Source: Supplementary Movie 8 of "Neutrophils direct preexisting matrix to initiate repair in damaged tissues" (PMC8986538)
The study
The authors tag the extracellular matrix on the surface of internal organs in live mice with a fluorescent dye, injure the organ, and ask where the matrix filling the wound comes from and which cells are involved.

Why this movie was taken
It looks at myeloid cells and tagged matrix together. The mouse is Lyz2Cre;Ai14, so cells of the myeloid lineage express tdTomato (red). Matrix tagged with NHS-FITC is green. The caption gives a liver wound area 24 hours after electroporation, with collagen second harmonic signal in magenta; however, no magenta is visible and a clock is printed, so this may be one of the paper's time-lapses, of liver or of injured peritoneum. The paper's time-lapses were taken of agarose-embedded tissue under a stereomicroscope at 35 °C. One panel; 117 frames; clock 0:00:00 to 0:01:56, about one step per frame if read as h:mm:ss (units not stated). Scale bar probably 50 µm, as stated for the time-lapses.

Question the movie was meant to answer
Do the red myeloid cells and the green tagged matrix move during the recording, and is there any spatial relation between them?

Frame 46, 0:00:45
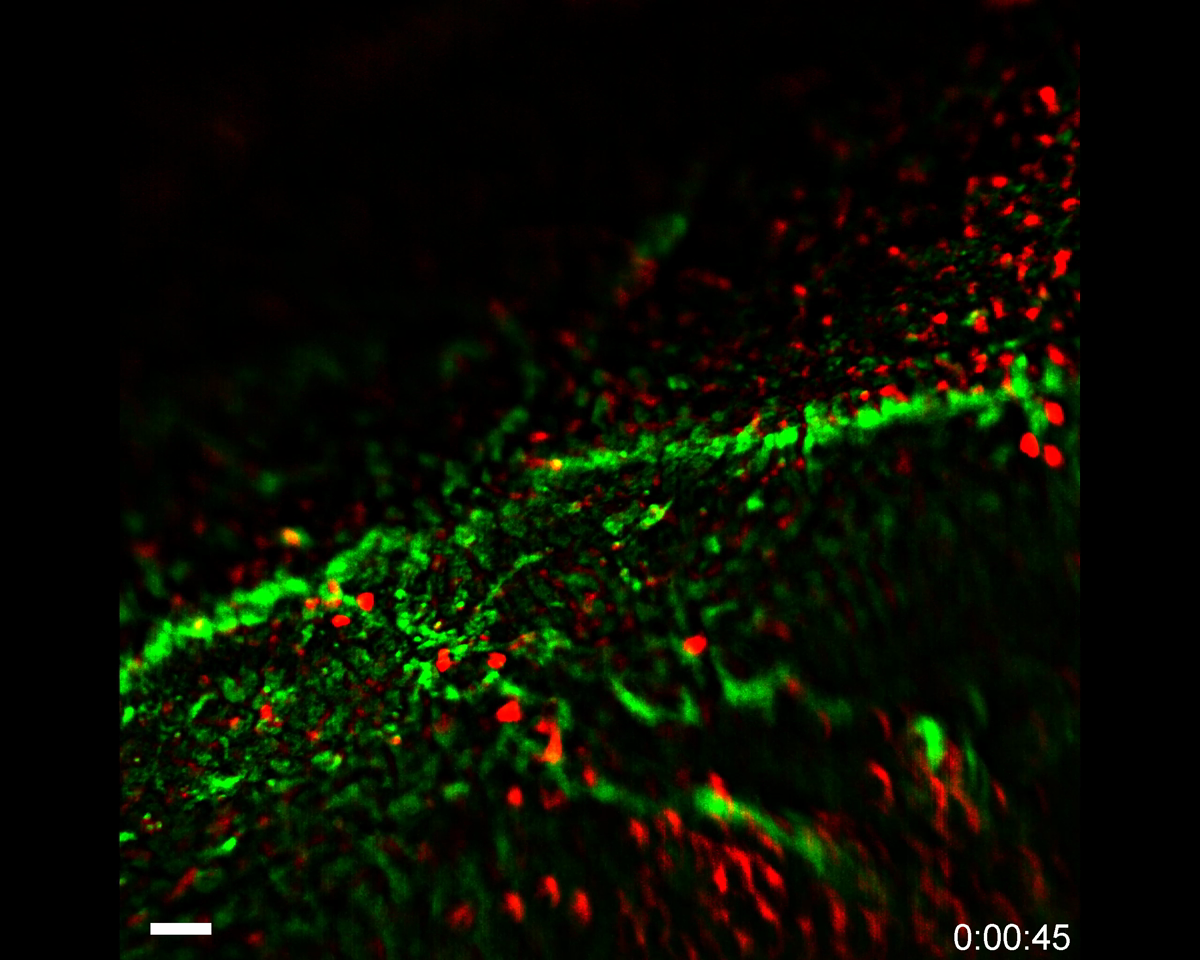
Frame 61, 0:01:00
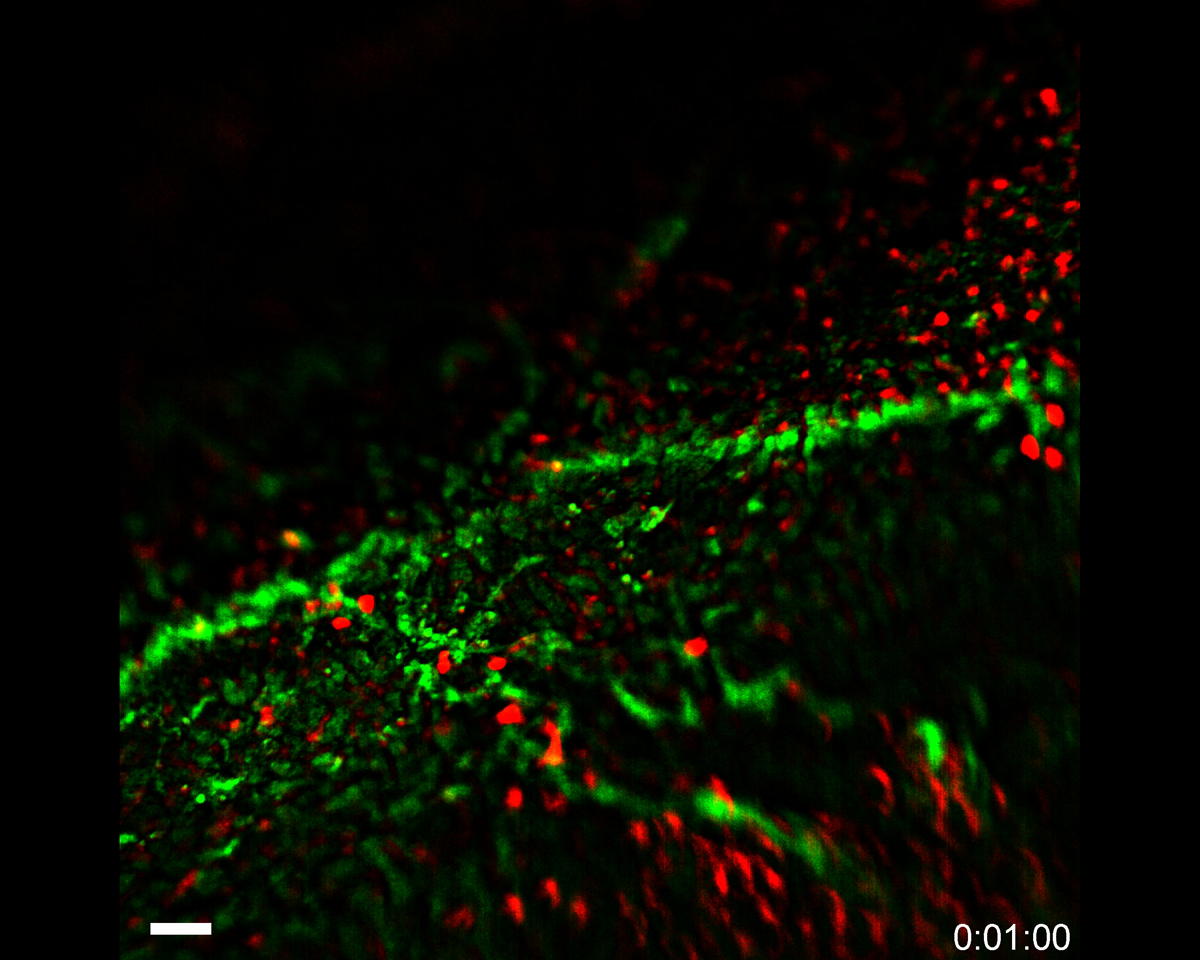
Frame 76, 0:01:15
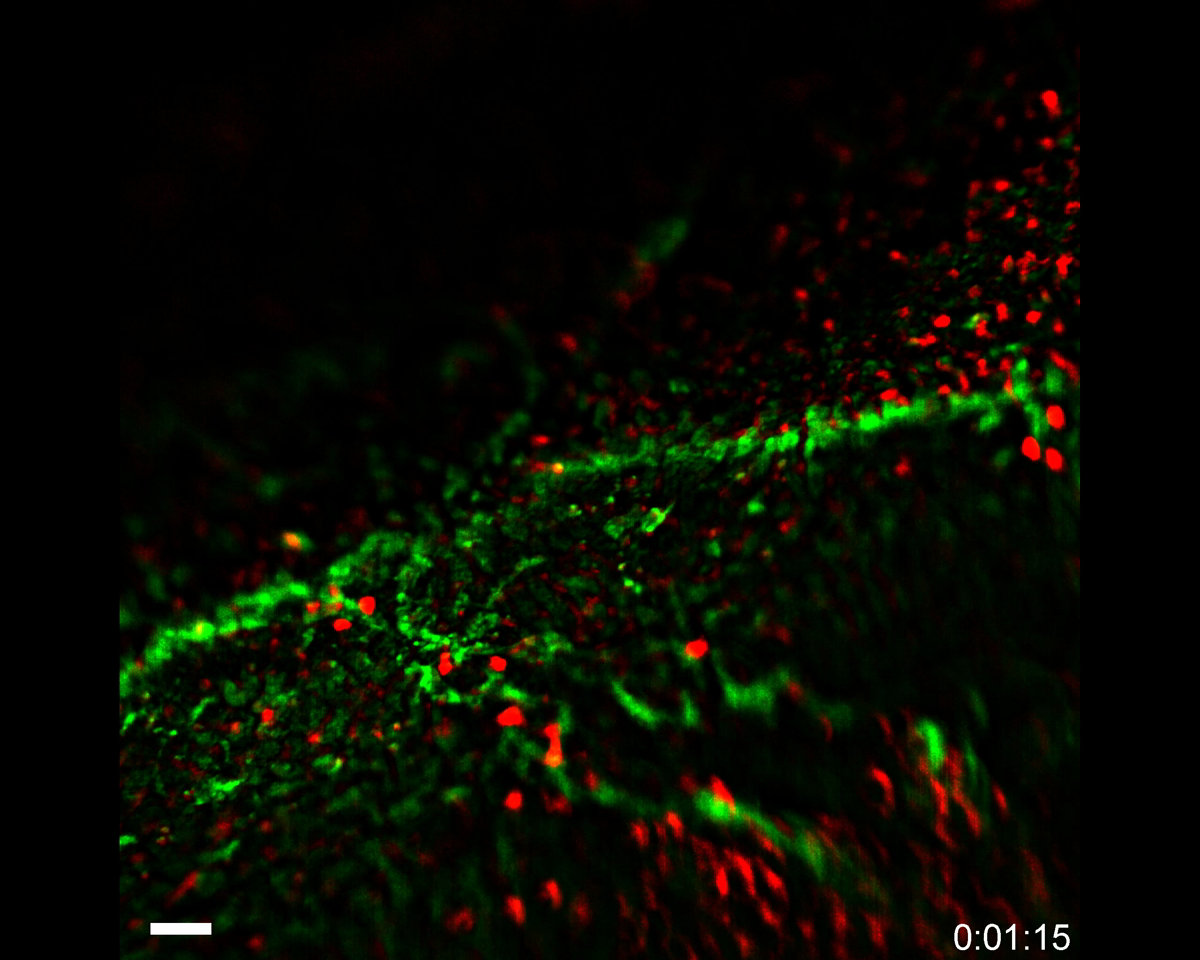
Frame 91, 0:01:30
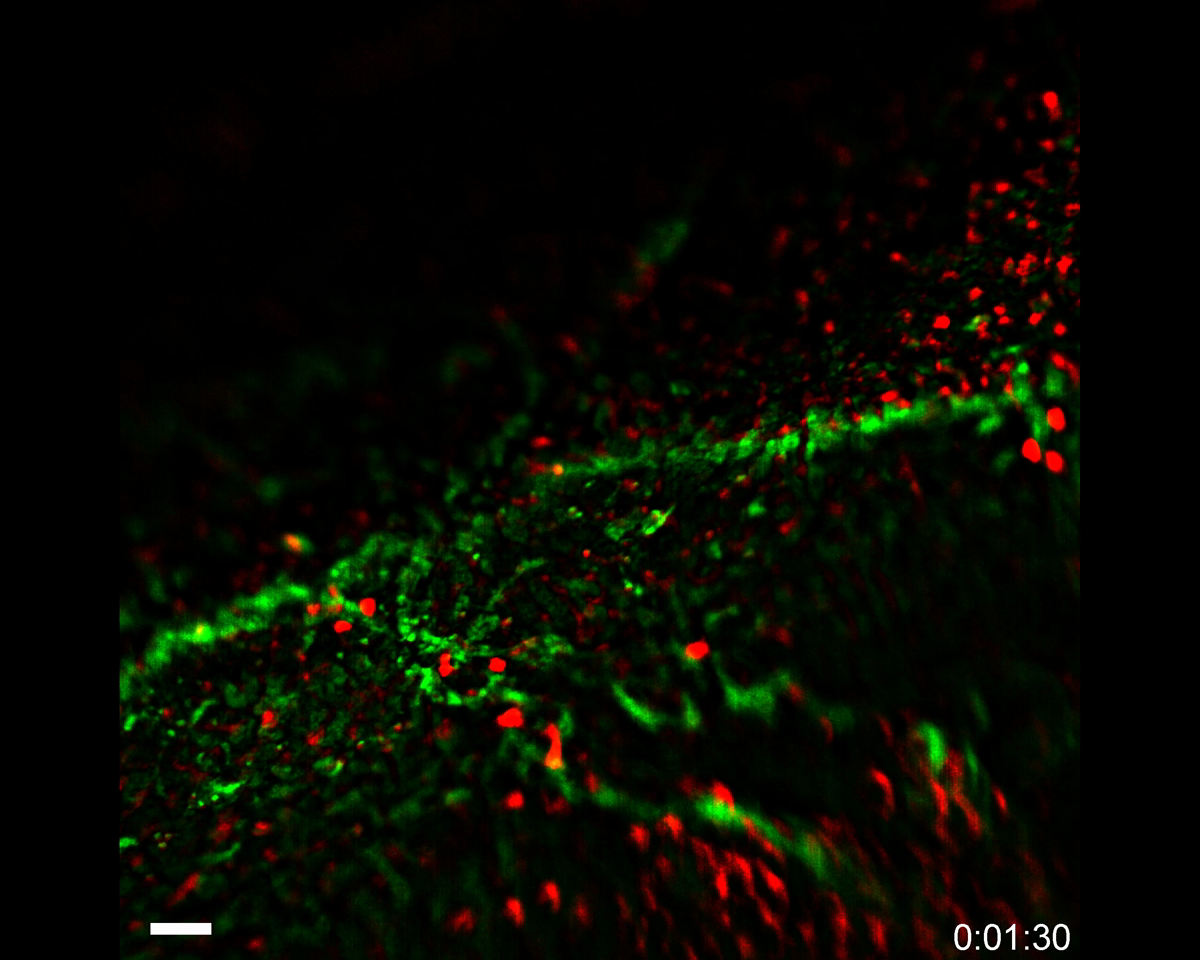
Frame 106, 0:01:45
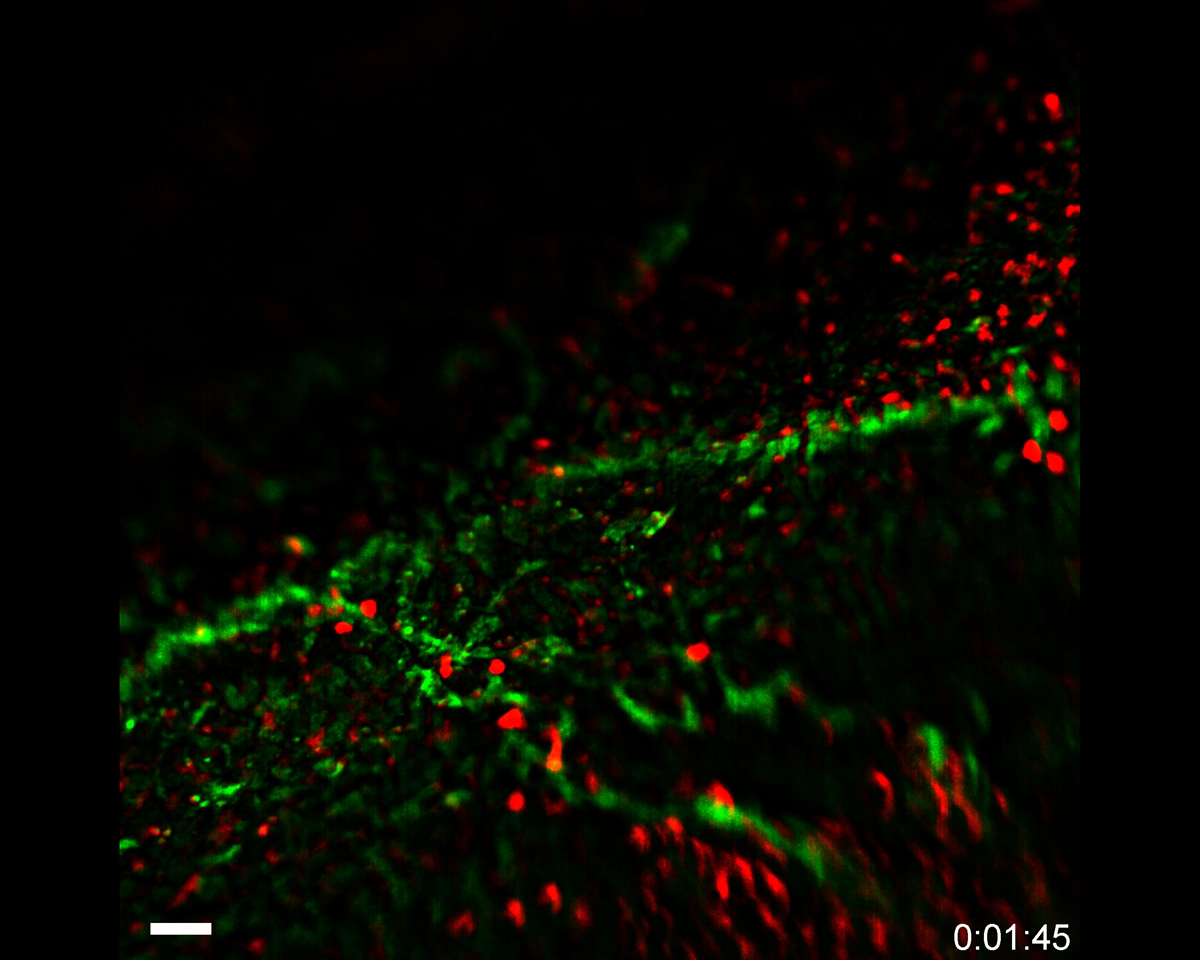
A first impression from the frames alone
An anchored myeloid cell is visited by matrix-bearing cells, then loses its tdTomato signal. Seen: this cell stays bright and in place through about frame 90. From about frames 34 to 57, small FITC/tdTomato-mixed spots collect at its lower edge. It then shrinks and dims, and by frames 107-113 it is nearly gone, while a stationary neighbour about 40 µm away brightens. This qualifies the notes' view that the large cells simply persist. Inference: it may have died, been fragmented or been cleared by visitors. In other tissues, neutrophils gather around a damaged or dying cell and swarm. It may also have left the focal plane or detached.

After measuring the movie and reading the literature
One stationary myeloid cell fades; cause unknown
In a mouse liver wound, one immune cell that had stayed put and bright faded where it sat near the end of the movie; matrix-carrying cells had passed it about 40 frames earlier, but one cell cannot show a link, nor whether it died or moved out of view.

What the movie cannot give comes first. There is one cell, no death dye, no depth series and clipped 8-bit signal, so neither its fate nor any effect of its visitors can be tested properly.

The observation itself is sound. A compact tdTomato cell below the left part of the green band stays in place and bright to about frame 95, then loses about two thirds of its red by about frame 112, leaving a faint body. Of 67 bright positions that held their signal to frames 86-92, it is the only one to end below half. Large anchored cells keep 75-90%. The green texture around it stays in register, so bleaching or tissue defocus does not explain the fade.

Matrix-bearing spots did visit, mainly in frames 28-54, as one transit across the cell. This is the heaviest early visit of 112 cells. With bleaching corrected, few such pixels remain by frame 82 and none from frame 91, so visible matrix carriers were not there during the fade. Moving red-only pixels were, and visitors without green are not excluded.

Does a visit predict loss? The counts lean that way without reaching significance: 5 of 16 early-visited cells end below half, against 14 of 96 others (p=0.14; p=0.26 without this cell). Total visits do not differ between 19 vanishing and 71 staying cells (p=0.90). Only 4 of 19 vanishing positions had a substantial visit in the 25 frames before their drop, but for 11 of them that window was cut short by the start of the movie. A second stationary cell nearby faded with its mixed visits beginning only around its loss, and the right-hand neighbour recovered its brightness while heavily visited. The link is therefore not shown, and not refuted.

Two ordinary fates remain about equal. The cell may have moved in depth: red processes around it extend and withdraw. Or it may have died and leaked its fluorescent protein: the fade is in place, and its half-maximum area does not grow. Both fates of neutrophils at inflamed sites are known, though this cell is identified only as myeloid.

The source paper shows this field in Fig. 4a with arrows on migrating cells only, and infers apoptosis of wound neutrophils from RNA. I found no account of an individual cell lost. The other time-lapse drifts and fades too much to test for repetition. The clock unit is not settled: at one second per frame the visitor would move about 1.4 µm per second, implausible for a crawling cell (inference), so no durations are given. This is one unresolved loss of low interest.

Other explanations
1. Death with leakage of tdTomato: about 38%. For: in-place fade without broadening; electroporated, explanted tissue. Against: no visible fragmentation; a faint body remains at frame 117. Untested: no death dye.

2. Delayed harm, or clearance, by matrix-bearing visitors: about 10%. For: strongest early visit, rare late fade, non-significant excess above. Against: 4, 0, 0, 0 mixed pixels in frames 82-117, the time of loss; companion (235,714) had none before frame 82 under bleaching correction, although it had 48 in frames 82-90 as it faded; the late-visited neighbour brightened.

3. Clearance by tdTomato cells without green: about 3%; red-only moving pixels are present at the right time (31, 11, 24, 15), though fading edges and process withdrawal can also produce them. Not excluded.

4. Transfer to the right neighbour: about 2%; timing overlaps, but no bridge in the kymograph.

5. Bleaching, focus or display artefact: about 5%; clipping and compression limit absolute values.

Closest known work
Nearest: PMC8986538 (source, opened). Same movie; infers neutrophil apoptosis in liver wounds from transcripts. What is left as new is only the track of one unnamed tdTomato cell.

PMC3413999 (opened in passages): neutrophils at inflammatory sites leave or die in situ; the same two outcomes left open here.

PMC11493610 (review, opened in passages): dying neutrophils can start swarms and macrophages cloak single-cell lesions. Different: here the visit precedes the fade.

PMC8298444 (opened in passages): intravital electroporated mouse liver with SYTOX and LysM-eGFP; has the death dye missing here.

PMC7612538 (opened in passages): reporters that separate death from engulfment in Drosophila; shows what a clearance claim needs.

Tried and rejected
Drift and bleaching; local defocus; transfer by kymograph; neighbourhood red budget, uninformative because moving cells enter; visits against loss, uncorrected (p=0.45 all, 0.20 local) and bleaching-corrected (p=0.90 all 19 against 71, 0.34 local 8 against 18). Splitting by more than 100 mixed pixels gives 8 of 19 vanishing and 19 of 71 staying (p=0.26), local 6 of 8 and 10 of 18 (p=0.42). All are underpowered. The static mixed-pixel count was dropped because it includes stationary matrix.

